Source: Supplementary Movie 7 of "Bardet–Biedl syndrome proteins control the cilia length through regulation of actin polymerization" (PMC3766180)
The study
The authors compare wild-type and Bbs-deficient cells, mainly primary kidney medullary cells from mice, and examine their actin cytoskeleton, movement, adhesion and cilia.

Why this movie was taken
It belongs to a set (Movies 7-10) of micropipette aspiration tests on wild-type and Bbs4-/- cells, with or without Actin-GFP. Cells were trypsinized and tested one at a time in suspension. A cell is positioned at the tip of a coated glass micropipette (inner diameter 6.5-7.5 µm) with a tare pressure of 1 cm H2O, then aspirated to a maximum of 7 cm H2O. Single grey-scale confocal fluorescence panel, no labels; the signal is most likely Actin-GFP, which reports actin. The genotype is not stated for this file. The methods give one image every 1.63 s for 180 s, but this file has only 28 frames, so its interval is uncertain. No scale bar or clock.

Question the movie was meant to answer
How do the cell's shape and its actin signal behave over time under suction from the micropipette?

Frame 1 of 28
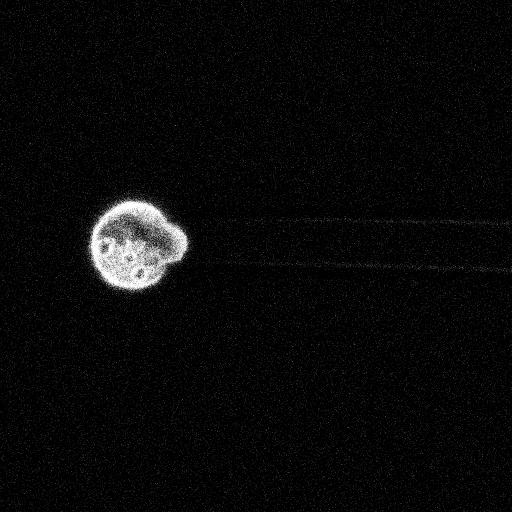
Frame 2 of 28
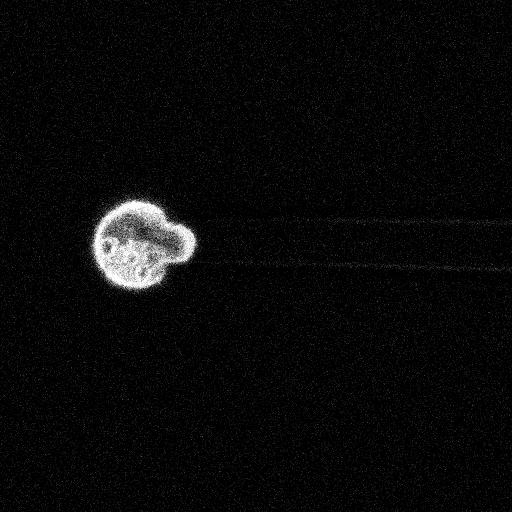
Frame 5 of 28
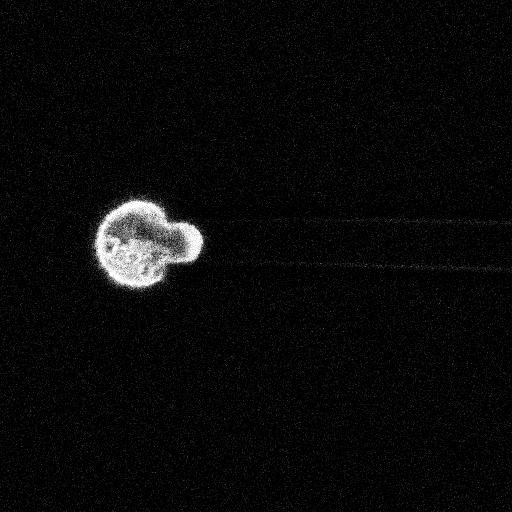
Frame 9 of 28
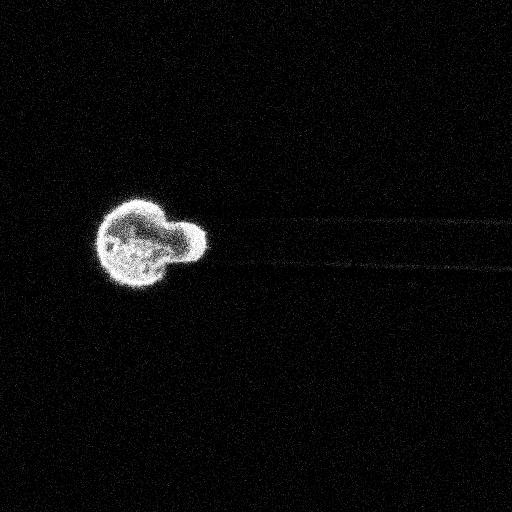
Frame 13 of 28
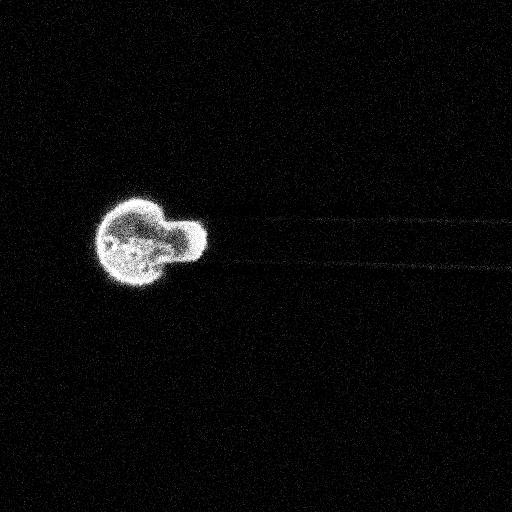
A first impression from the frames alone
The actin-rich cap grows and shrinks with the plug instead of persisting as reinforcement. Seen: a thin rim on the dome in frame 1 becomes a thick, bright crescent by frames 4-5, is thickest around frames 9-15 and thins once the tip retreats (frames 16-28), with no bare membrane ahead of it. Established: stretched cortex is expected to thin unless actin is added, and Actin-GFP reports both filaments and unpolymerized actin. Inference: thickening at the most stretched place needs either cytoplasm pooling ahead of a lagging obstacle or rapid filament assembly. The close link to plug length in both directions favours pooling, but the later cap also looks greyer and grades into the dim region, which would fit some filament loss after unloading. Saturation limits this reading.

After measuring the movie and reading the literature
Actin-bright cell tip thickens, thins under suction
In one kidney cell sucked into a fine glass tube, the actin-bright layer at its front thickened as the cell was drawn in and thinned almost in step as it slipped back, but the only other cell filmed this way kept a thick, bright front while slipping back.

What is untested comes first: no movie separates pooled actin from assembled filaments, since actin-GFP shows both, and pressure is not recorded. What follows rests on two cells of unstated genotype.

The observation itself is confirmed in this cell. As the plug lengthens from 23 to 47 pixels the bright cap thickens from 12.4±0.6 to 19.8±0.4 pixels (about 1.4 to 2.2 µm). When the plug slips back to 38 pixels, the cap thins to 16-17. The paired brightfield film, Movie 8, shows the same dome.

Is there a loading-unloading loop? Only a small one. Retraction thickness exceeds the loading line by 0.3-0.6 pixel, positive in 10-12 of 13 frames, and cap signal is 10% above the line when retraction starts but 5-8% below it in the last two frames. These go against perfect pooling, though a slight focus change could give them. Against a seven-pixel swing they are minor. A check without the shared tip coordinate keeps the link strong overall (r=0.89) but weaker during retraction (0.63). Clip-corrected brightness at matched length is alike, 237 early and 237-240 late, while unaspirated cortex and cytoplasm are steady. The late grey look is therefore mainly thinness.

The likeliest cause, at about 55%, is that cortex and organelle-poor cytoplasm fill a gap between the dome and a dim region, probably the nucleus. The cap is, however, a fifth brighter than inner cytoplasm, so added filaments remain possible.

The only other fluorescent cell, Movie 9, contradicts a general rule. Its cap also grows on loading, but at plug length 28 the bright zone is 21 pixels deep on the way in and 31 on the way back, and the tip brightens relative to the rim from 1.40 to 1.51. Meanwhile the dim region leaves the plug. Thus growth is seen in 2 of 2 cells, shrinkage in 1 of 2. Nuclear position could account for the different depth, but not clearly for the brightening.

The paper uses these films for length and stiffness; Figs 2E and 3B and the supplement's text do not describe the cap. The picture of Fig. S1 could not be opened. The nearest opened paper, PMC3439462, already shows tip-specific GFP-actin breakdown and remodelling during aspiration; what remains is a depth-length comparison in two differing cells. Actin-GFP's strong cytoplasmic signal is a published reason for caution. This is a modest case of a known kind.

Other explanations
1. Reversible filament assembly, about 25%. FOR: cap reaches cortex-like brightness and peaks 10-13 grey levels above its matched-length value; early excess and late deficit in cap signal. AGAINST: it must follow length with at most about 0.6 px lag. Actin-GFP cannot separate filaments from monomer.
2. Persisting reinforcement: about 5% for Movie 7. In Movie 9 it is open: at L=28 thickness is 21 px on loading (f2) and 31 on retraction (f20); at L=33-35, 23 (f3) v. 37 (f17); tip/rim brightness 1.40 v. 1.51 and 1.34 v. 1.44. Nuclear withdrawal may explain the thickness.
3. Focus or section change, about 15%. AGAINST: cortex and cytoplasm brightness steady, brightfield shows the same length change. It could account for the few-percent changes. Movie 9 loses signal to f16 and recovers at f17; only frames with total 11.6-11.8 were compared.
4. Saturation alone: rejected as cause of thickness change.

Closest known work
Nearest: PMC3439462 (opened), same aspiration method, chondrocytes with GFP-actin: leading-edge cortex distorts, breaks down or blebs, then gradually remodels; rear stable; incomplete shape recovery on unloading. Left as new: cap depth against plug length on lengthening and retraction, with dim-region position, in two kidney cells that differ.
PMC4769141 (opened): actin-GFP gives more cytoplasmic signal, probably G-actin, and blurs cortical remodelling; supports caution.
PMC4769095 (opened): leading-edge LifeAct signal drops at a bleb and recovers, some blebs retract.
PMC11217425 (opened): F-actin gathers at the aspirated neck of HEK cells, not the dome.
PMC4255193 (abstract only): pressure for membrane-cortex detachment.

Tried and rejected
First kymograph missed the plug axis. Phase correlation gave unstable shifts; template tracking replaced it. Movie 9's automatic mouth was unstable; debris on the pipette was then tracked, with weak match scores in f10-16 (0.24-0.44), so those frames carry no argument. My earlier "no clear loop" was narrowed to "small loop" after a check. Frame interval is unknown (about 6.5 s if every fourth image was kept: inference). Pressure is not recorded, so the cause of retraction is unknown.

